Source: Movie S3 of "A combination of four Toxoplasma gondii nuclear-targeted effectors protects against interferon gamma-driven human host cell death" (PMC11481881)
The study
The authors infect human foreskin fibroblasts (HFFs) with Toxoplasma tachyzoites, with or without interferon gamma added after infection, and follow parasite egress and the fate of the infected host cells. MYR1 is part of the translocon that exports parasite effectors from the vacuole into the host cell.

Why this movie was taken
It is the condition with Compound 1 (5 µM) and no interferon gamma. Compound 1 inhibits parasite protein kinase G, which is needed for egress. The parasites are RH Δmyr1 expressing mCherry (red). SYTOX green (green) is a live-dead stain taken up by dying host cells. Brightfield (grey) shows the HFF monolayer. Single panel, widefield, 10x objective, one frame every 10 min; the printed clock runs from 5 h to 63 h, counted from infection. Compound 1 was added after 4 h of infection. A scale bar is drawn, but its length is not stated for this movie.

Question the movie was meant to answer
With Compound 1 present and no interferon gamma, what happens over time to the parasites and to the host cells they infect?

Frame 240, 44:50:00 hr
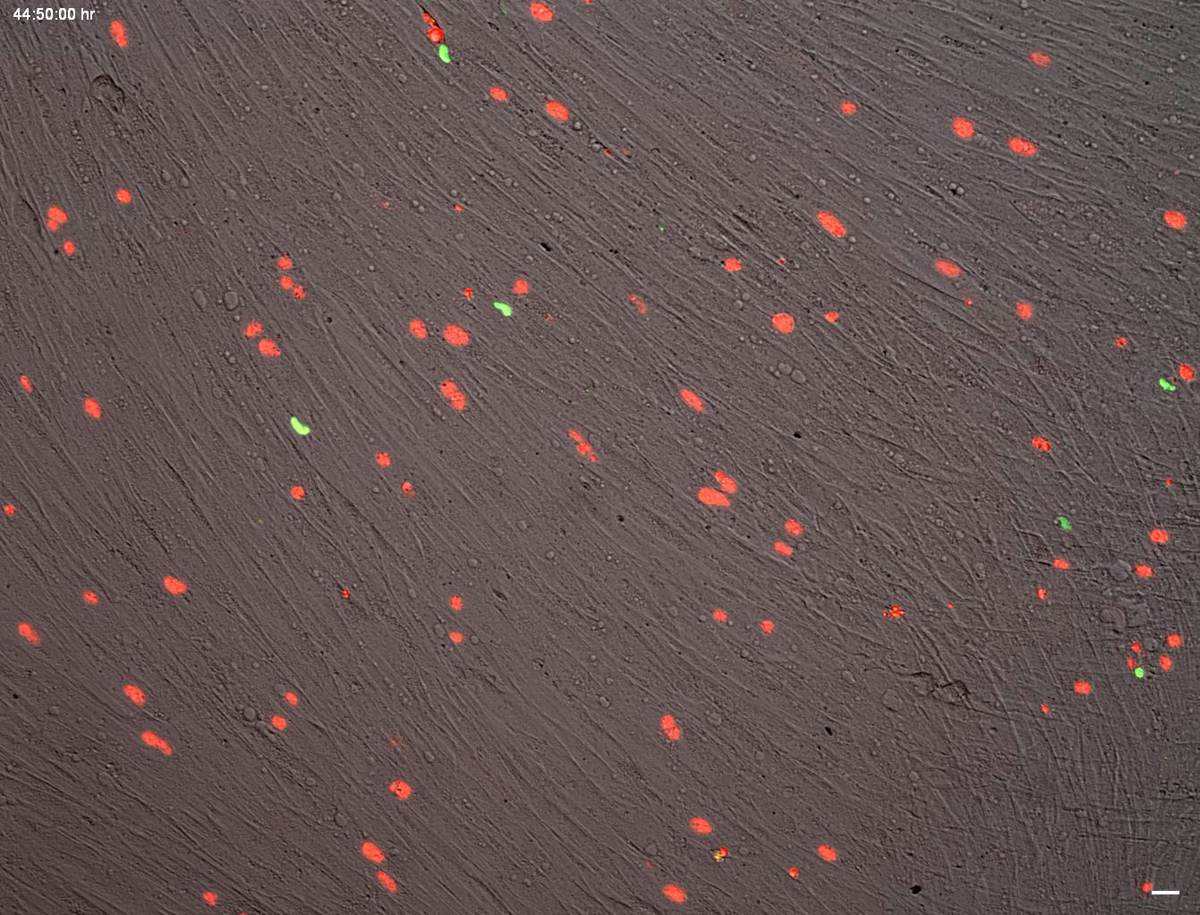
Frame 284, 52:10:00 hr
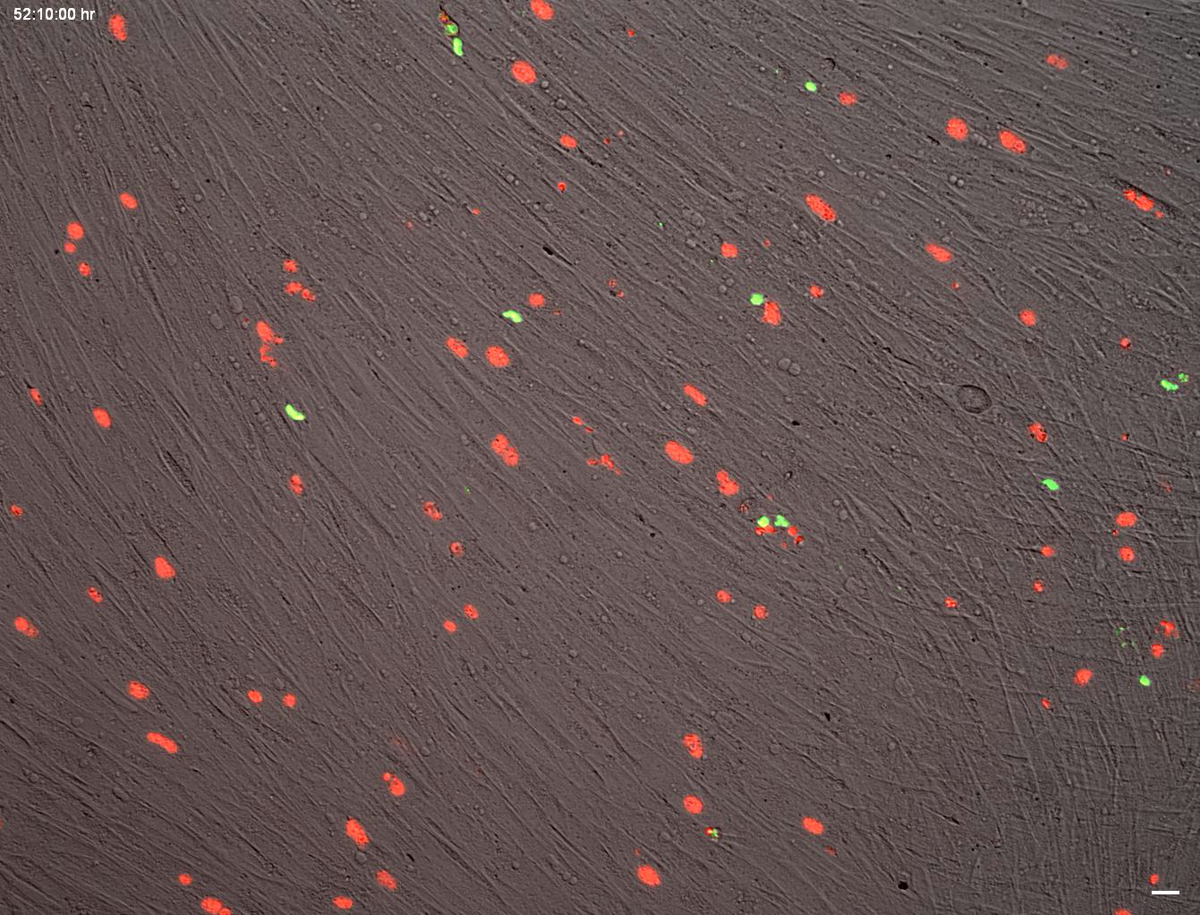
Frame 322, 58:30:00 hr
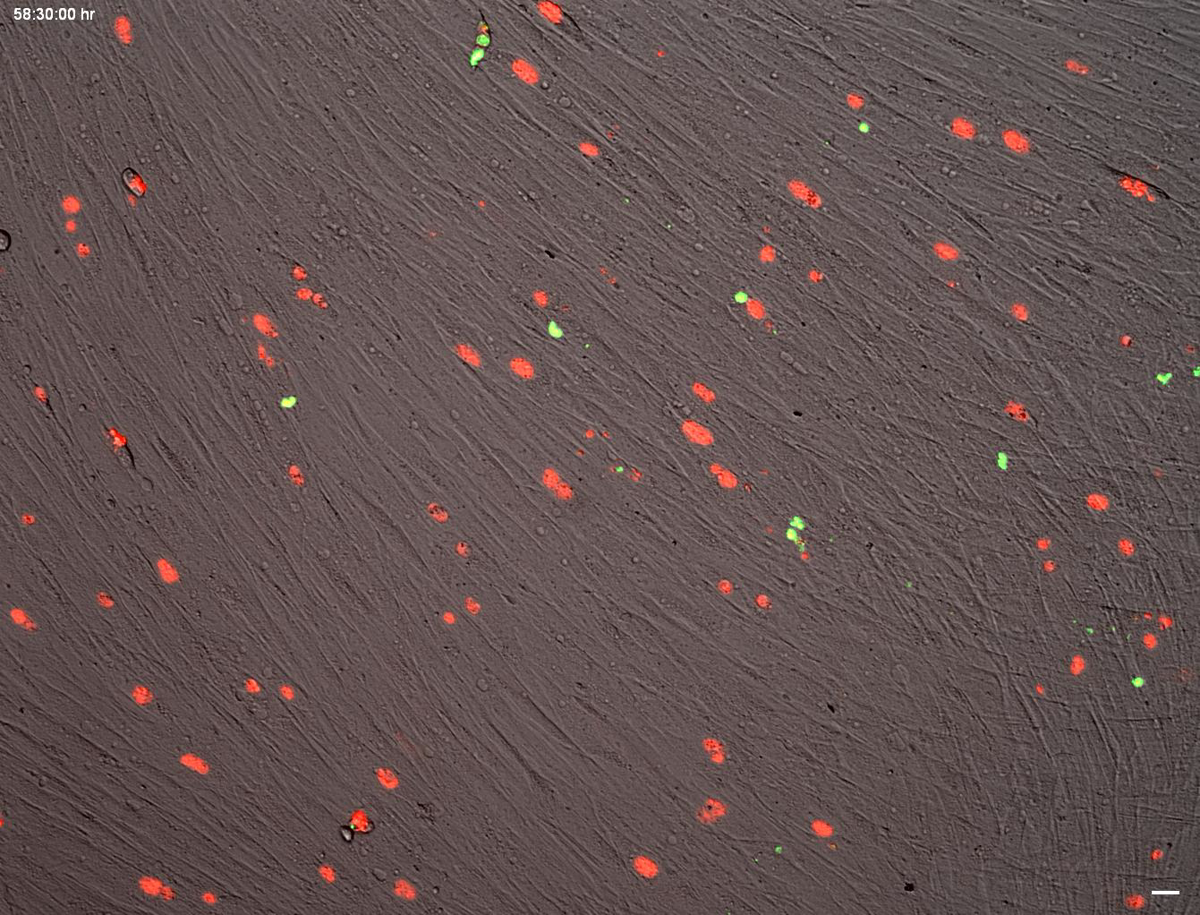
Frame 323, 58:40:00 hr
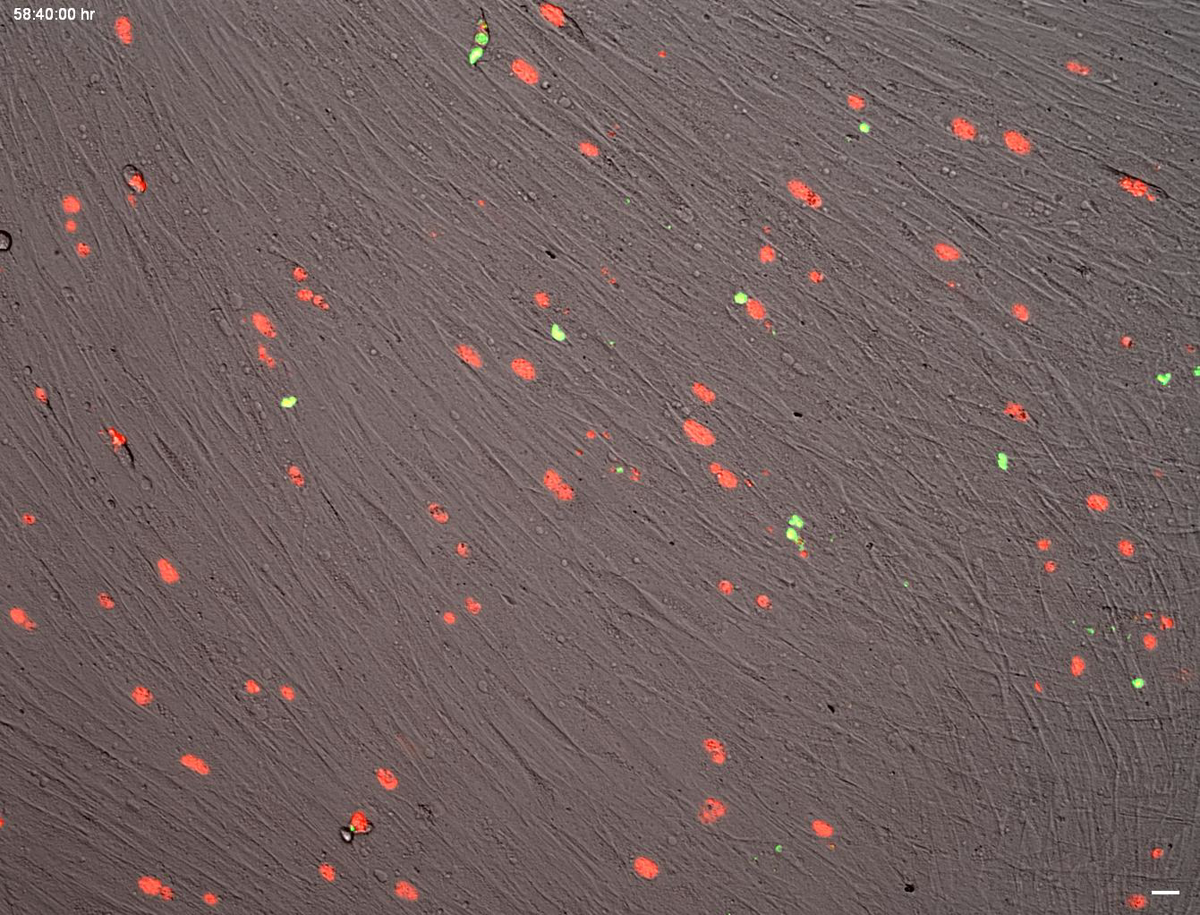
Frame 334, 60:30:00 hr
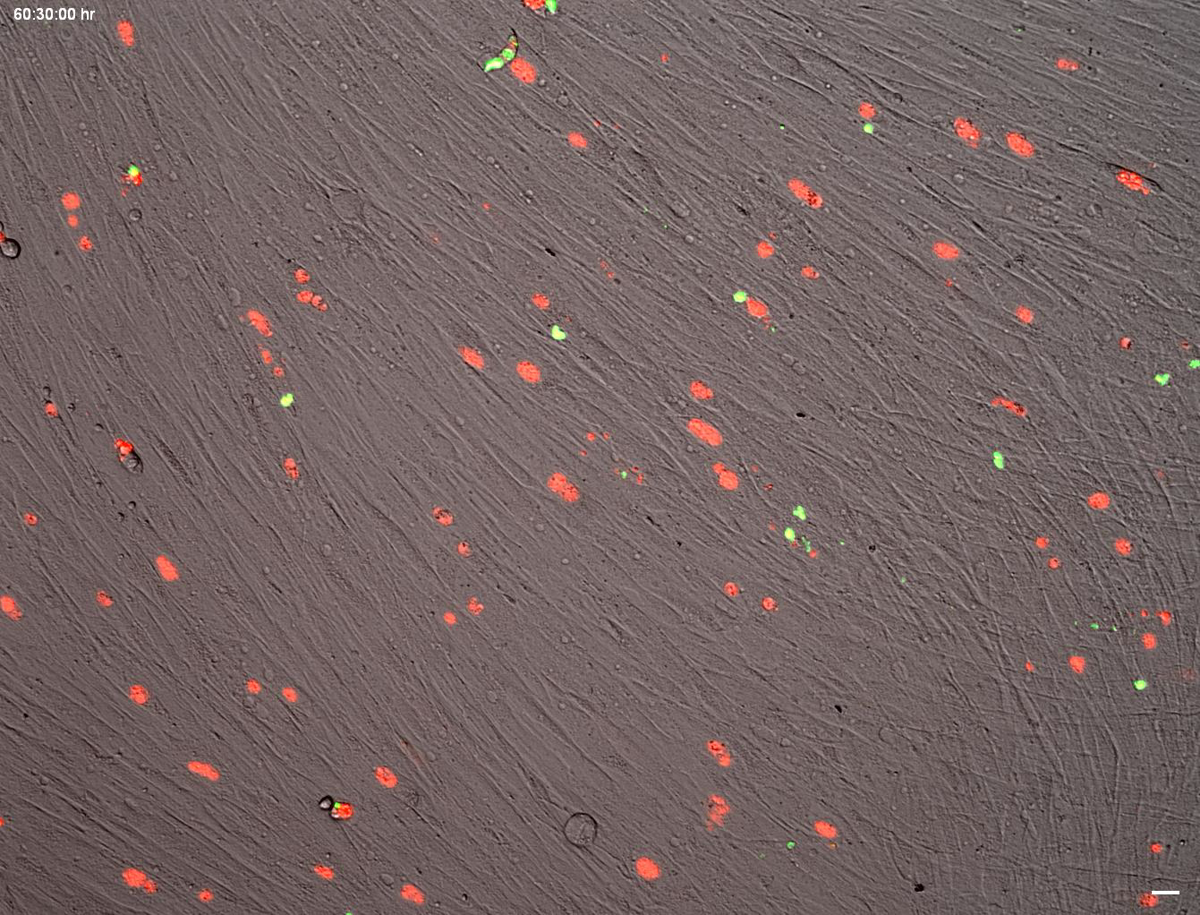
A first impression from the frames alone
Two vacuoles break into pieces over hours and the pieces keep mCherry, with no host nucleus staining at first. From about 43:20 the spindle-shaped vacuole becomes ragged and spreads as separate dots along the fibroblast axis. A second, small vacuole splits at about 44:50 into a few dots. Some dots are still mCherry-positive at 63:00. The mid-field site gains only a SYTOX speck, from about 53:30, and no bright nucleus-like body is seen at either site. This is far too slow for egress. Parasites may be dispersing inside a living host after the vacuole membrane opened, a vacuole may have been split by host division or traction, or some parasites may be dying slowly. Surviving free parasites that cannot glide would be an unusual state.

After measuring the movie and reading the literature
Trapped parasite clusters slowly break up in cells
With parasite exit blocked by a drug, two of 71 tracked Toxoplasma clusters broke into separate pieces over hours with no death-dye-stained host nucleus nearby, and both then lost most of their red signal.

The break-up is real but rare: 2 of 71 tracked vacuoles (A and B) fragmented with no nucleus-size SYTOX body nearby, and a third (C) was found by eye but not measured. What the movie cannot show is whether the vacuole membrane opened or whether the host is alive; there is no membrane or host-outline marker.

The spindle vacuole, A, is one red body from 5 h to about 42 h. It shortens within 30 min, then its surroundings turn refractile in brightfield for about 40 min. A lobe detaches at about 43:20, and over ten hours the red separates along the fibroblast axis into about six pieces. The small vacuole, B, starts to stretch at about 43:30, earlier than the reader said, and becomes two, then three dots. B shows no refractile episode.

The reader was right about the missing nuclear stain. The same detector found stained nuclei beside other vacuoles, and three of those vacuoles fragmented after the stain. So fragmentation happens both after host death and without visible host death.

The idea that the pieces survive needs narrowing. At A, red is conserved for over nine hours of separation, then halves at about 53:00-53:30 as a small green speck appears, ending at 0.39 of its earlier level; 54 comparison vacuoles have a median of 1.00. B also fades, without green. Against a general loss, some pieces at A stay bright and C is still red at 63 h. That the speck is dead parasites is inference.

The timing does not match normal egress: vacuoles viewed in movie S1 scatter fast with a stained nucleus alongside. Nor does it look like host division: no rounded cell appears at A or B, while one is unmistakable elsewhere at frame 170. I favour opening or dismantling inside a SYTOX-excluding host, then parasite loss (about 45%); prior parasite degeneration and splitting into closed smaller vacuoles (about 22% each) remain live.

In movie S4, with interferon gamma and the drug, one of two viewed candidates does the same; tracking losses (63 of 90) prevent a rate. The paper plots a clearance class there (Fig 1H) but not for the drug alone, where it reports 10% host death and pictures intact vacuoles. Figs S4-S8 were read only as legends. Vacuole disruption in human cells is known under interferon. What is left as new is its slow course in two vacuoles without added interferon and with egress blocked.

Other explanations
1) Parasites degenerate first, for example after long drug exposure, and the vacuole falls apart (about 22%). For: later red loss at A and B; B loses some red from the start. Against: red at A conserved for over 9 h. 2) The vacuole divides into smaller closed vacuoles through host traction or pre-existing lobes (about 22%). For: pieces at A align with the fibroblast axis, some pieces at A and C stay compact and red. Against: repeated splitting to small dots and red loss at A and B. 3) Slow, leaky egress with parasites outside the host (about 6%). Against: no nuclear SYTOX, very slow movement; S1 vacuoles viewed scatter fast with a stained nucleus. 4) Host division (about 4%). Against: no rounded-cell ring at A or B, while one is obvious at frame 170 elsewhere; not checked at C beyond the frames seen. 5) Artefact or always-separate vacuoles (about 1%): A traced as one body from 5 h, B from frame 150.

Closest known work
Nearest, opened by passages: PMC11481881 (source). Same movie, strain and drug; counts clearance, but only with IFN gamma. PMC10732073 (p97/VCP, opened by passages): vacuole disruption, acidification or envelopment in human cells; differs in being IFN gamma-stimulated, type II Pru, early hours and without egress block. PMC6147133 (ASH4, opened by passages): disordered vacuoles and poor dispersal after egress; differs because that concerns architecture inside the vacuole and normal egress. PMC5527314 (PKG commentary, opened by passages): PKG loss blocks egress without affecting replication; nothing found on late vacuole fate. Search openings only, not opened: PMC5119857 (endo-lysosomal destruction of type II vacuoles under IFN gamma) and PMC6294395 (PLP1 in egress). Left as new: the time course of slow break-up in 2 of 71 vacuoles without added IFN gamma and with egress blocked. Seven searches returned no description of it; absence from title and abstract searches is weak evidence.

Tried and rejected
Splice or jump artefact: none at the break-up. Always-separate vacuoles: rejected for A and B. Host mitosis: no ring at A or B, with a positive control at frame 170. Fragmentation after host death: true for 3 other vacuoles, not A or B. Bleaching as cause of red loss: 54 comparison vacuoles keep their red. A check (first S4 tracking) returned nothing, probably a time-out, and was repeated on every second frame. Limits: red saturates (maximum 255), so values are relative; tracking labels can swap where vacuoles touch; one field, one strain; no wild-type Compound 1 movie. Tests that cannot be run on these data: membrane marker, host outline, infected-nucleus identity, wild-type control.

